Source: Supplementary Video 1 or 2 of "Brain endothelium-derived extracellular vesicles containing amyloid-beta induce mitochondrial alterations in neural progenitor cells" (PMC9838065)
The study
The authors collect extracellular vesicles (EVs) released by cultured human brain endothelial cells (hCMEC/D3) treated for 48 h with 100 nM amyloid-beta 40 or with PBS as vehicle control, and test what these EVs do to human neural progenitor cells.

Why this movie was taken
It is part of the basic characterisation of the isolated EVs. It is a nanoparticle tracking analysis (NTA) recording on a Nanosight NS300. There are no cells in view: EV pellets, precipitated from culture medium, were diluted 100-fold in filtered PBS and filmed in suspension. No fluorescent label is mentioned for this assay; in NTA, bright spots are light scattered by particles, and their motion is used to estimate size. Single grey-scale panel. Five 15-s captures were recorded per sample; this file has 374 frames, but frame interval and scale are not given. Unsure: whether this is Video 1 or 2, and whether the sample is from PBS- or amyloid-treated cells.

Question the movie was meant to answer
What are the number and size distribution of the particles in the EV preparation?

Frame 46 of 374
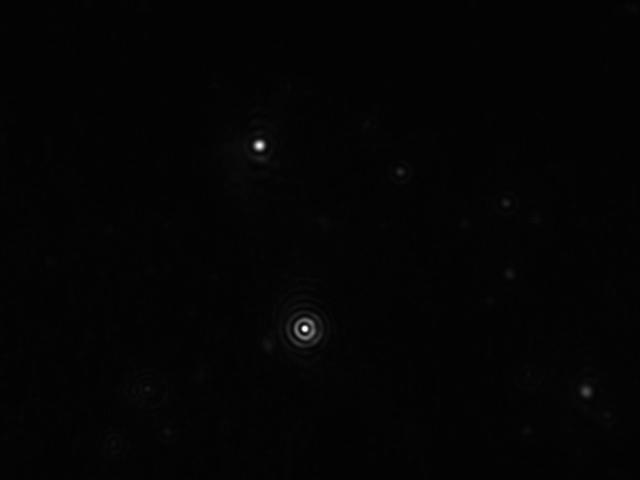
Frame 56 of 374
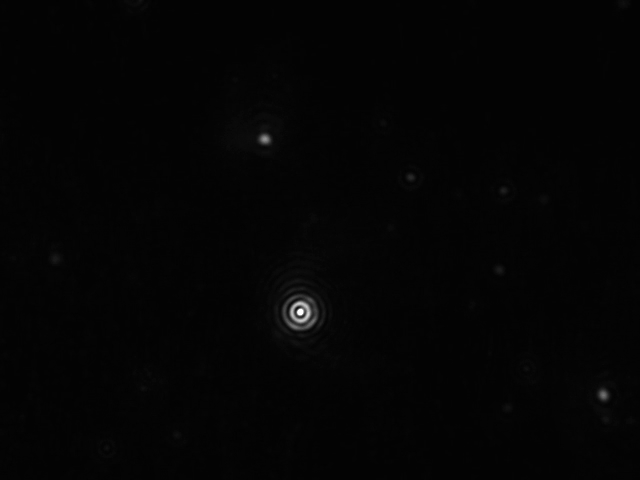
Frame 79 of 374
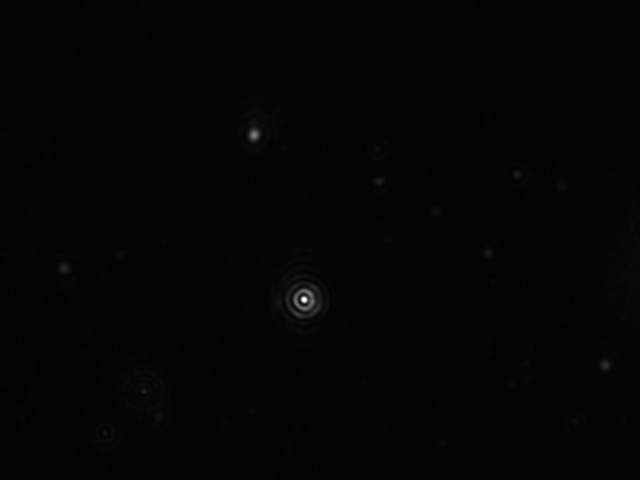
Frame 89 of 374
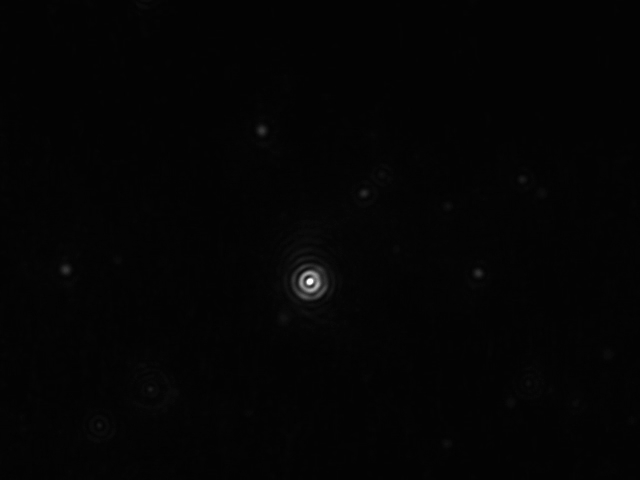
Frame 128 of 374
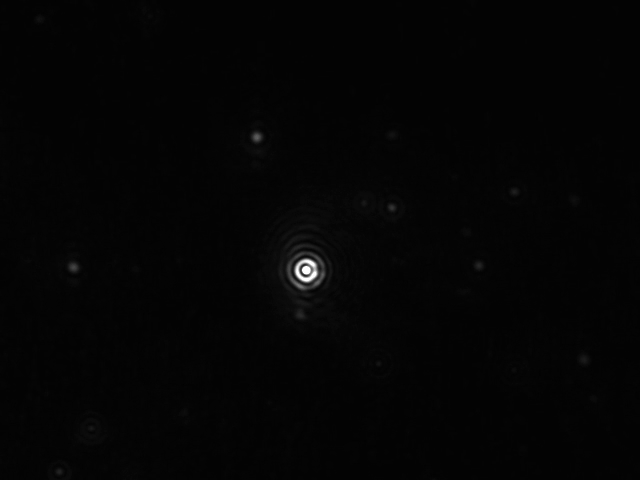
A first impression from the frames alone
Several appearances near the upper edge may be one blinking scatterer, not a series of new particles. Seen: a broad-ringed or hazy spot appears near the upper edge at about frames 11, 56, 89, 113-140, 154-164, 181-215, 256-259, 287, 303-307 and 355, and is faint or absent between them. By eye on the contact sheets these sightings lie on one smooth path. It goes slightly backward at first, then steadily forward by about a sixth of the field width, staying in a narrow band near the edge. My notes treated the late sighting (303) as a new arrival. At 205 its core looks split into two side-by-side lobes. Inference: one slowly moving scatterer with deep off-states, such as a tumbling or interfering doublet near the edge of the observed depth, may re-enter the analysis as several short tracks. That would inflate the count and blur the size distribution. Several similar particles drifting through is the main alternative.

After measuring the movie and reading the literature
One flickering clump mimics several new particles
In this recording of cell-derived vesicles, a spot that seems to vanish and reappear near the top edge is very probably one large, irregular particle that flickers from frame to frame, probably because it tumbles, and a simple tracker breaks it into many short tracks.

What could not be tested comes first. There is no scale bar, no label saying which movie is amyloid-treated, and no record of the tracks the authors' software made. Rotation itself was not measured.

The observation holds for one particle in one movie. A kymograph of the top strip shows a single interrupted trace. Viewed frame by frame, it flickers between bright rings, a double core and near darkness within one to a few frames; the longest dim runs last eleven frames. All 14 long gaps between frames 116 and 356 are crossed by at most 8.1 px, in line with its ordinary jitter and drift. Dim frames averaged along the path keep faint light, though the deepest are mostly blank one by one. Part of the early absence, around frames 37-108, is the spot lying beyond the picture border. A ringless haze also reaches the edge around 284-302, and after 357 the ringed spot is lost in haze.

Tumbling of one irregular, large particle is the best cause, but is inferred. Its core is double in 65 of 141 measured frames, with lobe separation steady over time and the axis pointing in many directions. Ring size does not follow brightness, which speaks against focus as the main cause, though it shrinks slightly with time. Its flicker is unrelated to that of 19 neighbouring tracks. Its long-lag motion is the slowest of 40 tracks, suggesting roughly a micron across if typical particles are near 180 nm. In the other movie one of 29 long tracks shows similar double cores without going dark. Whether this is a vesicle clump or precipitate is unknown.

The consequence is only partly supported. My simple linker without gap memory gave 58 fragments at an intermediate threshold, of which 14 lasted three frames or more, 6 five or more and 3 ten or more; numbers vary strongly with threshold and memory. A minimum-track filter would drop many. Flicker also hides the particle in some frames, so counting frame by frame would undercount it. A bias to small size is plausible but my estimate is rough. The published size curves reach baseline by about 450 nm, so the object was discarded, undersized or not in the plotted data; I cannot tell which.

The paper does not discuss this in the passages read. The mechanism is known: rotation of non-spherical particles causes flicker that perturbs tracking, and large ones can be undersized. What remains is a worked example of a known limitation.

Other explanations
(a) Several particles in turn on one path: about 4%. Against: 14 of 14 long gaps are crossed by at most 8.1 px, and no second ringed spot was seen. For: haze at the top edge at 284-302 shows another source can come close.
(b) Two free particles seen in projection: about 3%. Against: core separation has no trend over 240 frames. Limit: my lobe search stopped at about 14 px.
(c) Moving through focus or the laser sheet as main cause: about 5%. Against: first ring radius stays at median 7.5-8.4 px in five time windows and does not follow brightness (rho 0.03, p 0.78), although it falls slightly with time (rho -0.23, p 0.02) and could be measured in only 105 of 141 frames. Slow axial drift may modulate the envelope.
(d) Shared laser or camera flicker, dropped frames: under 2%. Compression may erase weak light.
(e) Inflated count in the authors' data: cannot tell.

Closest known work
Nearest: PMC5543194 (opened): rotation of non-spherical, particularly high-aspect-ratio, particles makes scattered light flicker, which can perturb tracking, detection and sizing; the software does not account for rotation. Same instrument family and NTA 2.3. Left as new: only one worked example in an EV sample with a changing double core and a fragment count.
PMC7235079 (opened): non-spherical particles above 500 nm may be mistracked and sized too small (citing Patois 2012, not opened).
PMC3760643 (opened): particles above threshold are counted, only those tracked a minimum number of consecutive frames are sized; NTA cannot tell aggregates from large EVs.
PMC7699299, PMC3503628 (opened by passages): no flicker passage found. PMC2852530: unavailable.

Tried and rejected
Absence at 37-108 as a pure off-state: rejected, centre out of field. Shared flicker: rejected. Focus change as main cause: disfavoured. Sighting at 303 as a fresh ringed arrival: rejected, though another hazy source is at the edge then. Continuous rotation angle: not obtained; angles jump. Jitter-free diffusion: slope 0.56-1.47 px^2/frame by axis and lag window, and bright frames still show 3.3-4.2 px^2 at lag 1, so size and bias are rough. First sham windows crossed other particles; 13 offsets were used instead.

